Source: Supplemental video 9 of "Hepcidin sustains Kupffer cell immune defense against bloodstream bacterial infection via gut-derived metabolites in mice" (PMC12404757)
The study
The authors infect mice through the bloodstream and film the living liver by intravital confocal microscopy. They compare wild-type (WT) mice with Hamp1-/- mice, which lack hepcidin, the main hormone regulating body iron, and test whether gut bacteria influence Kupffer cells, the resident macrophages of the liver.

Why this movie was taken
It compares both genotypes with and without pretreatment with the gut bacterium Lactobacillus intestinalis. Four panels: top left Hamp1-/- control, top right WT control, bottom left Hamp1-/- given L. intestinalis, bottom right WT given L. intestinalis; controls received sterile PBS. All mice were then challenged with GFP-labelled E. coli. Kupffer cells are blue and E. coli green. The printed clock runs from 00:00:00 to 00:25:00, read here as 25 min (hours:minutes:seconds), though its units are not labelled. No scale bar is shown in the frames.

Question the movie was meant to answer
How do Kupffer cells and circulating E. coli interact over time in each of the four groups, and does this differ with genotype or pretreatment?

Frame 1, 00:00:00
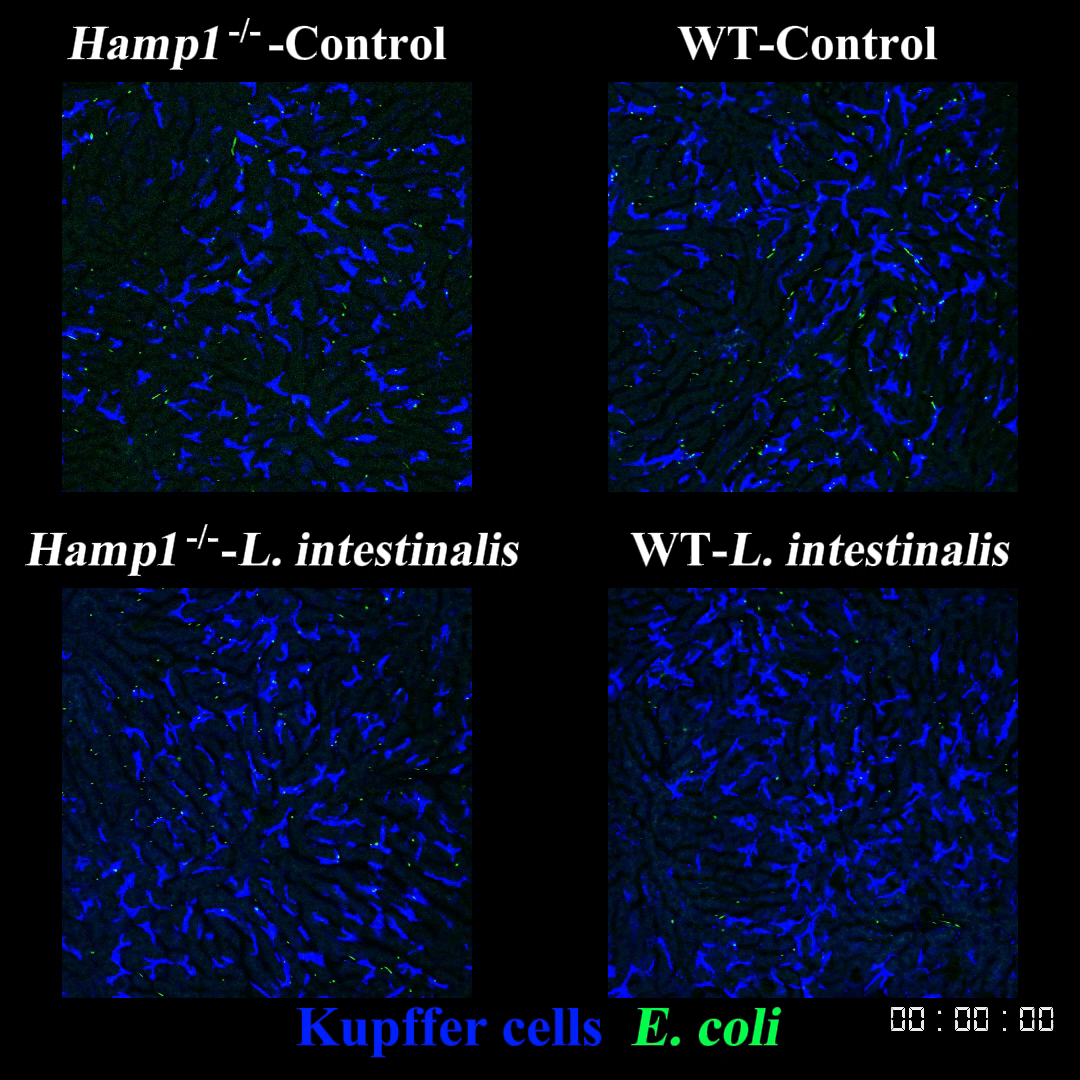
The liver is filtering bacteria from blood that percolates slowly through its sinusoids, the narrow channels seen here as dark, winding gaps between faintly autofluorescent plates of hepatocytes. Kupffer cells sit inside these channels, and their branched, elongated bodies follow the vessel paths and put receptor-bearing membrane directly in the flow. They are dense in some regions and sparse in others; in other work they concentrate toward the portal side, where blood enters, but the zones cannot be assigned here. From other studies, Kupffer cells catch bacteria under flow, partly through the complement receptor CRIg and scavenger receptors, then engulf and kill them [PMC9342791]. Hepcidin limits iron export by degrading ferroportin; the experiment asks whether its loss weakens capture, and whether *L. intestinalis* alters it.

At clock zero, *E. coli* have already reached the sinusoids in all four livers, as separate points or short streaks; the streaks probably mark bacteria carried along during the scan. Capture has also begun, but not equally: about 50 fixed GFP spots overlap Kupffer cells in the WT control, some 15 in each *Hamp1*-/- liver and almost none in treated WT. The treated WT field also has less than half the WT control's passing bacteria. The four films therefore start from different loads and supplies, perhaps through delivery or timing, so this is a baseline, not a verdict. One optical plane cannot separate binding from engulfment.

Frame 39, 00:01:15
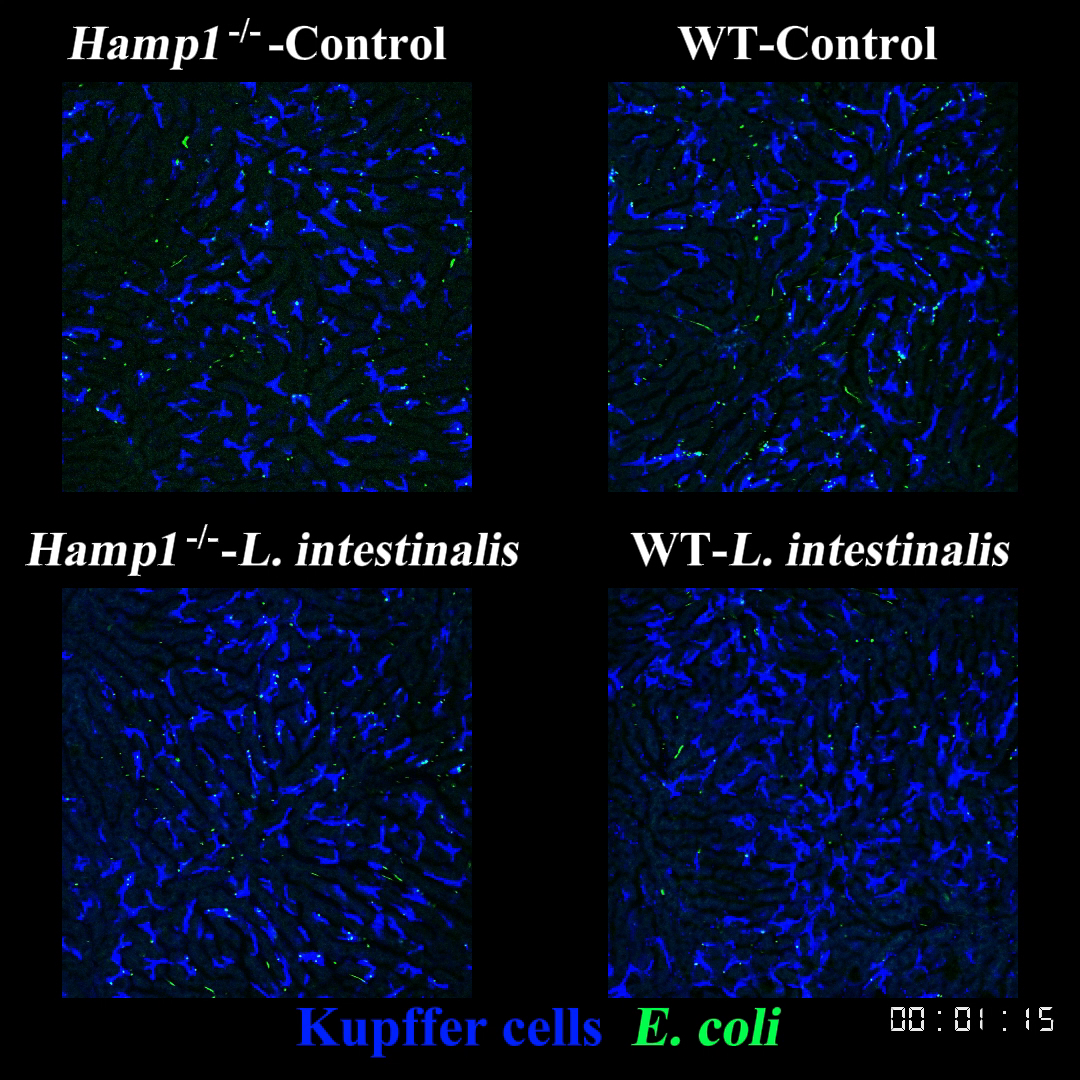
Kupffer cells are now pulling *E. coli* out of the blood faster than they lose its signal, so bacteria accumulate on them within 75 seconds. GFP spots overlapping Kupffer bodies have multiplied, most clearly in the WT control, where several cells carry small clusters. The Kupffer cells themselves hold their positions and shapes, so flow brings the prey to them. Streaks and isolated points keep appearing at new places in the channels, showing that bacteria are still circulating. Fast accumulation fits receptor binding, probably through CRIg; engulfment may have begun but cannot be resolved here, and killing cannot be judged.

Both *Hamp1*-/- livers also gain bound bacteria, so loss of hepcidin does not abolish capture, although the untreated one gains visibly fewer than the WT control. Treated WT gains the fewest, but few bacteria are passing through its field either, so limited delivery could explain this as well as weaker capture.

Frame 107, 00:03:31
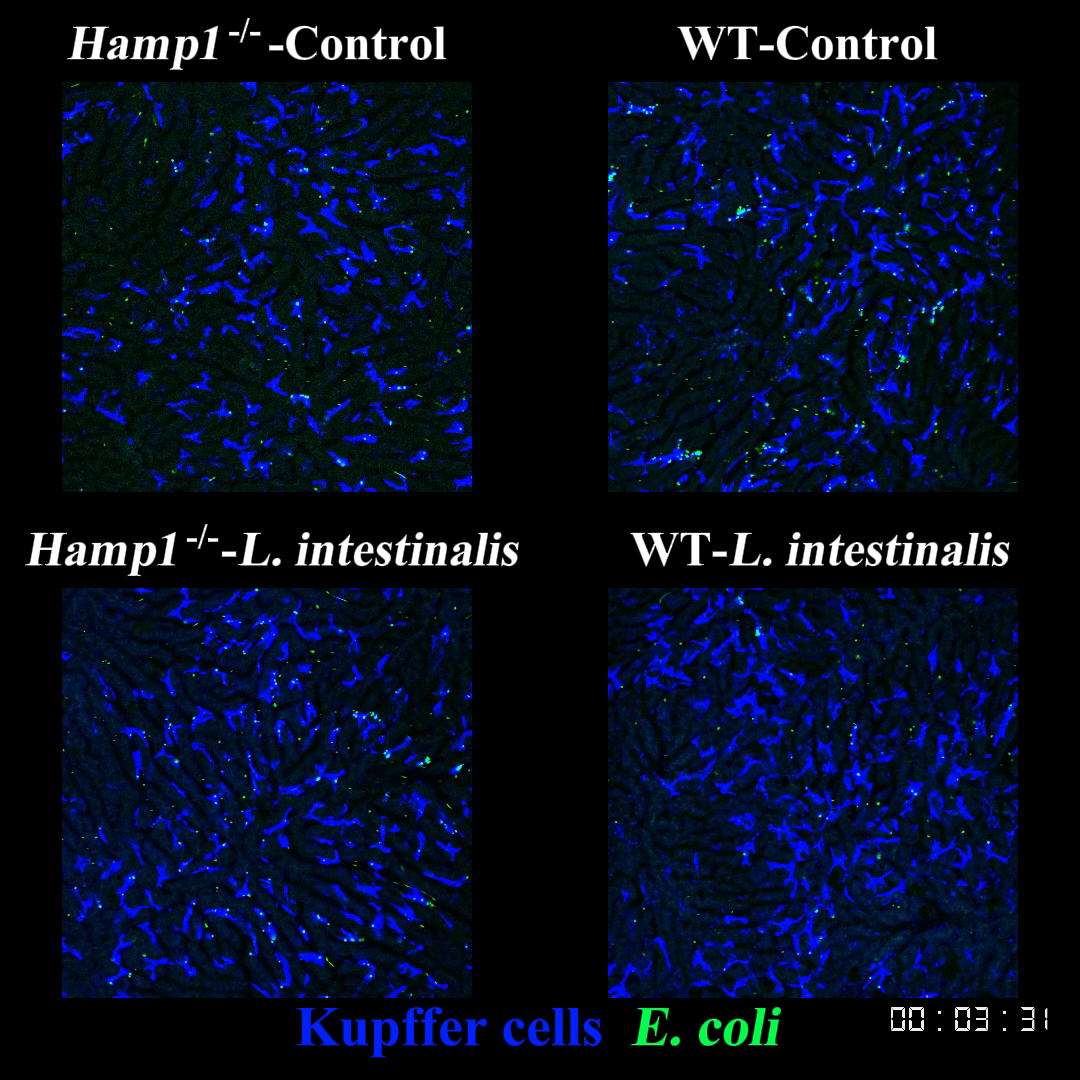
Kupffer cells keep adding *E. coli* to their load, and the work is shared unevenly. In the WT control, cells that already held bacteria at 00:01:15 now carry larger, brighter clusters, and at least one new cluster has formed, while about half of the Kupffer cells remain nearly empty. Repeated capture at the same sites probably reflects which sinusoids deliver most bacteria, although cells may also differ in receptor density. Clusters that persist from one time point to the next indicate firm retention, but not whether the bacteria are inside the cells or dead.

Treated WT now gains bound bacteria too, including a growing cluster on one cell, so its low early count partly reflected slow or sparse delivery. A few spots there stay fixed beside no visible Kupffer cell; they may be held by endothelium, another leukocyte or an out-of-plane macrophage. Treated *Hamp1*-/- develops a row of captured bacteria along one channel. Untreated *Hamp1*-/- gains almost as many new bound spots as its treated counterpart over these two minutes, and one of its Kupffer cells, empty at 00:01:15, now holds a small cluster, so its cells are still loading actively. Fresh streaks show that bacteria are still circulating.

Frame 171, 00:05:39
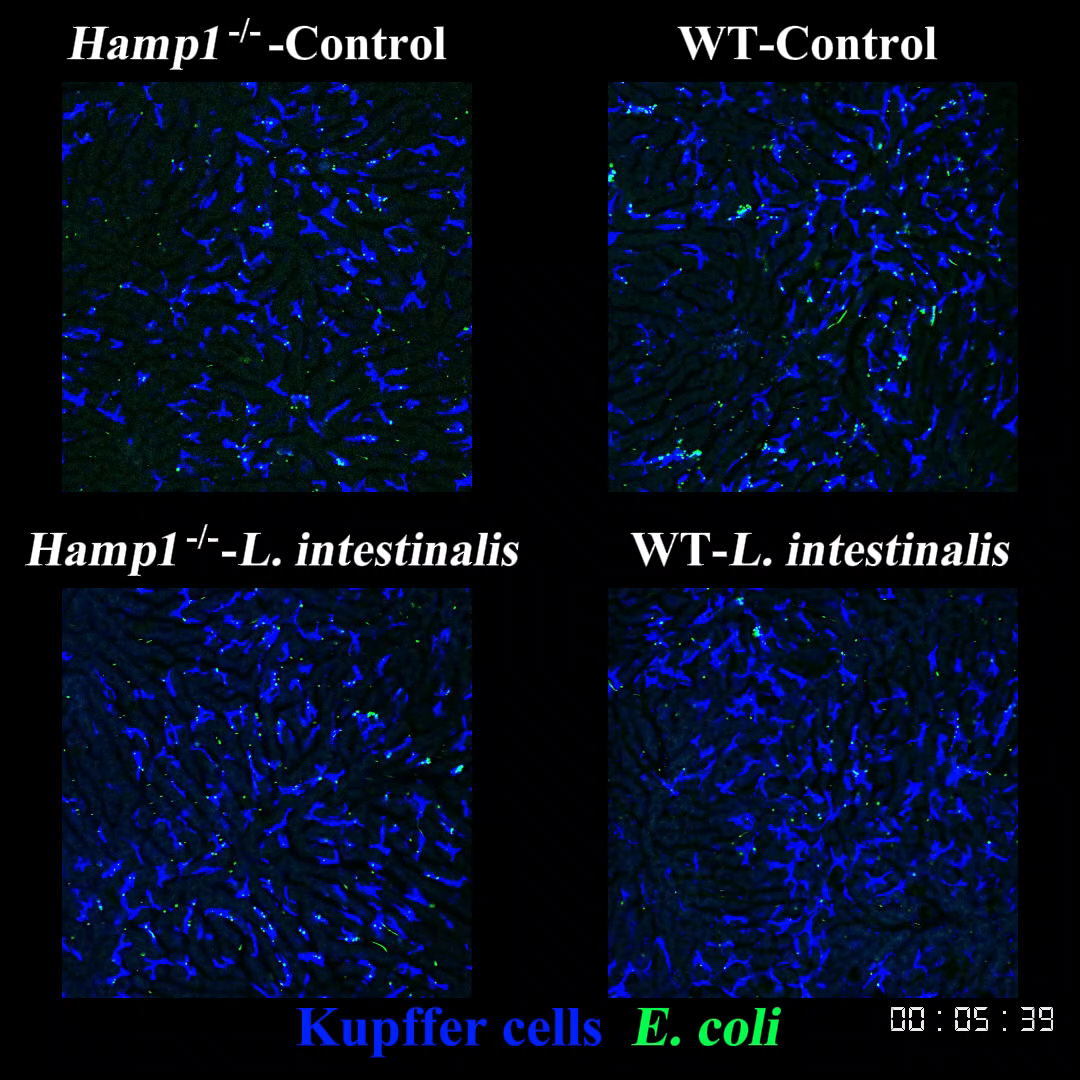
Kupffer cells are still loading in all four livers, but more slowly than in the first three minutes. In the WT control the largest clusters remain on the same cells and most brighten further, several by roughly a quarter to two-fifths since 00:03:31, while few new sites appear. Traffic through these sinusoids held roughly steady over the first five minutes, so the slowing is unlikely to mean that prey has run out; the most favourable sites may be filling, or killing may have begun to offset capture.

In treated *Hamp1*-/-, a string of bacteria has become a brighter, tighter clump. Its total signal rose, so new bacteria joined it, and the macrophage may also be gathering bound prey inward. Treated WT enlarges its early cluster and adds bacteria to other cells, raising its fixed spots on Kupffer cells from about 30 to nearly 50. Untreated *Hamp1*-/- rises from about 64 to 79, a relative gain like that of its treated counterpart, and the cell that began a cluster by 00:03:31 brightens. Its load remains well below the WT control's, but it is not stalled.

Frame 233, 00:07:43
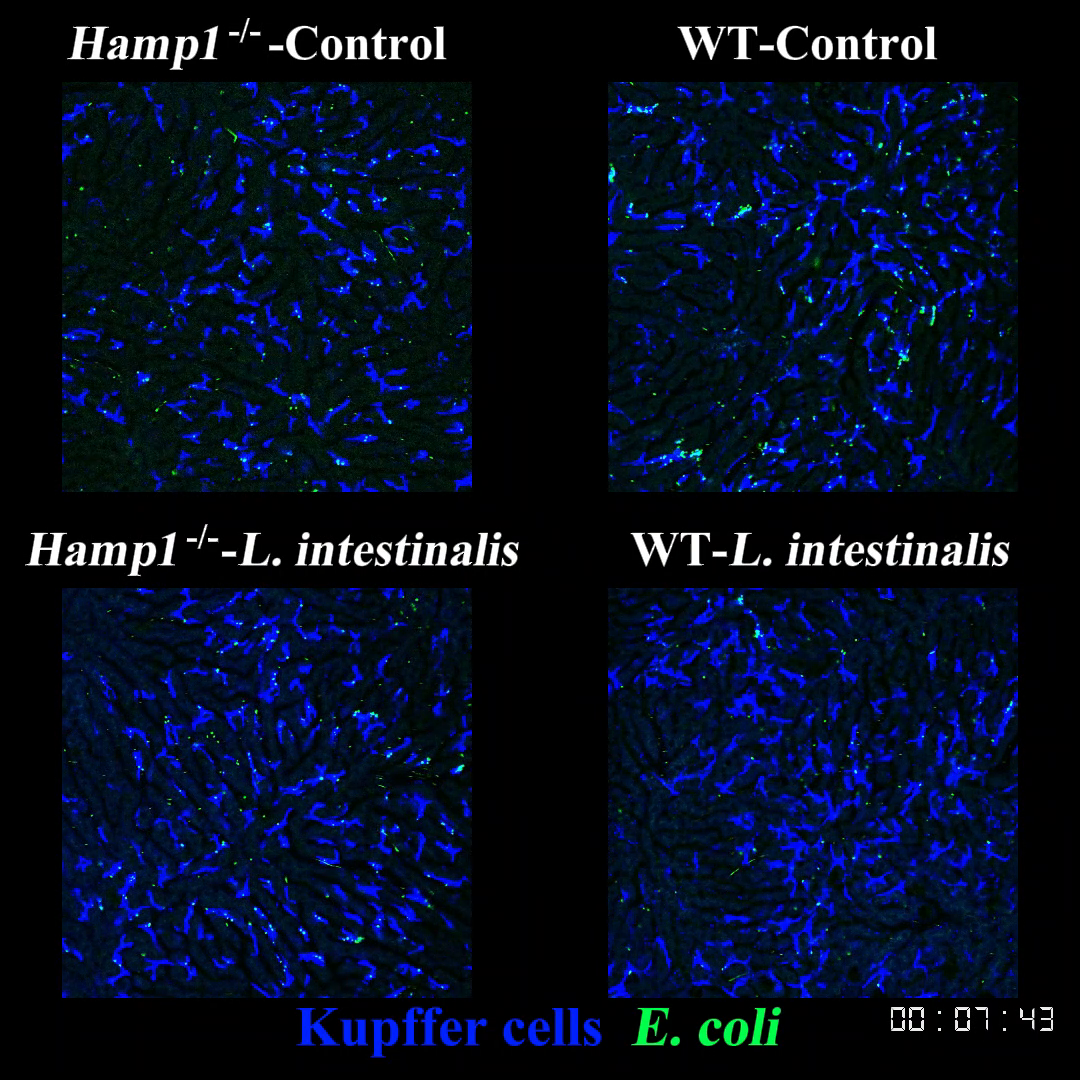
Kupffer cells in the WT control are still adding cargo, chiefly at new small sites: fixed GFP spots on them rise from about 138 to 159, and some clusters grow while others level off. Levelling at individual heavy cells may reflect local saturation, because neighbouring cells still capture.

Untreated *Hamp1*-/- adds about 13 bound spots, a relative gain similar to the WT control's, and close to half of its Kupffer cells now carry some bacteria. New streaks and loose points keep entering its sinusoids, but early traffic there was about a third lower than in the WT control field, and its Kupffer cells cover less of the tissue. Fewer encounters could therefore explain part of its lower load, alongside any fault in capture.

In treated *Hamp1*-/-, bacteria reach a cell that already holds several, leaving an extra bright spot at its edge, while the other clumps persist. Treated WT is steady over this interval and still has the sparsest traffic of the early minutes, so its low load may partly reflect low supply. Persistent GFP does not show whether captured bacteria are alive.

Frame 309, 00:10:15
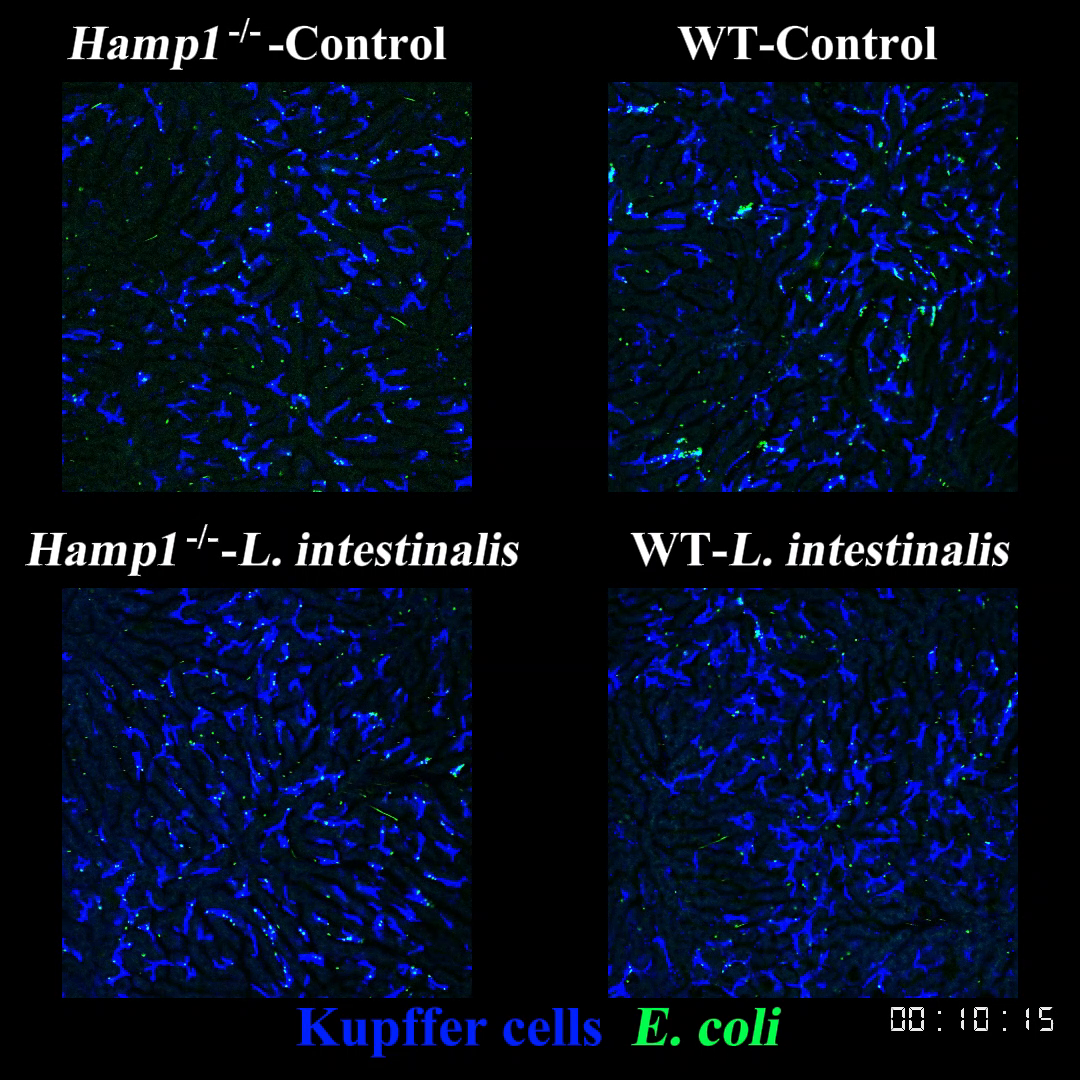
The groups now diverge in time as well as amount. Untreated *Hamp1*-/- cells have stopped gaining: their fixed GFP spots, about 90 at 00:07:43, no longer rise although streaks still cross the sinusoids. Most are single spots, though one Kupffer cell keeps a compact group. Because spots disappear at some sites while others appear, this plateau is at least partly a balance of gain and loss, by detachment, digestion or movement out of plane.

Treated WT shows the clearest rise, from under 50 bound spots to about 70, spread over many cells, while its early cluster stays nearly constant. Its Kupffer cells can capture and are loading late.

In the WT control, the count of bound spots is nearly flat, but several large clusters still brighten, so loaded cells are not all saturated; another cluster, which had trailed beads downstream along its sinusoid, is dimmer. Treated *Hamp1*-/- retains its row and adds bound spots, although its brightest clump fades. The extra spot at the edge of one of its cells was brief, whereas the other bacteria on that cell remain, so the added bacterium or bacteria probably failed to attach firmly.

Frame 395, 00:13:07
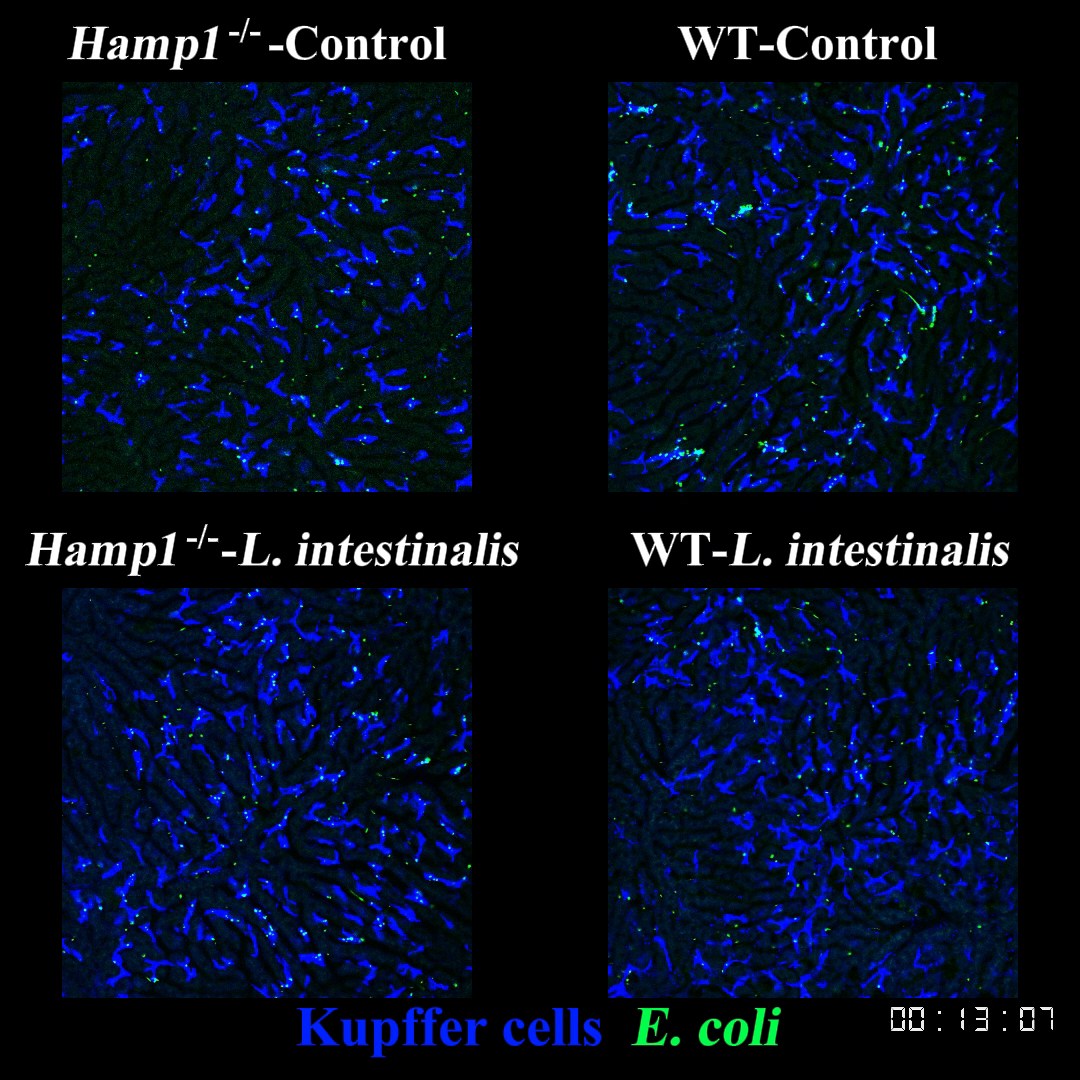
Kupffer cells are mostly in a slow phase, but two cells' worth of change stands out against it. In untreated *Hamp1*-/-, the cell with the compact group roughly doubles its GFP signal, so a macrophage without hepcidin can build a substantial load even while the total for its liver hardly changes. In treated WT, the early cluster grows by about a quarter and more cells acquire fixed spots, so its gradual loading continues; loose *E. coli* still change position throughout its sinusoids.

In the WT control, the largest clusters stay at the same sites with little change in total signal. A fresh streak runs up to one loaded cell without obvious growth of its cluster, which fits local saturation, though one streak cannot show whether contact occurred. A different cluster keeps shrinking while its Kupffer cell remains in view; bacteria may be leaving it or losing GFP as they are digested.

Treated *Hamp1*-/- retains its row of bound bacteria and adds about 20 more fixed spots elsewhere, so it pulls further ahead of its untreated counterpart.

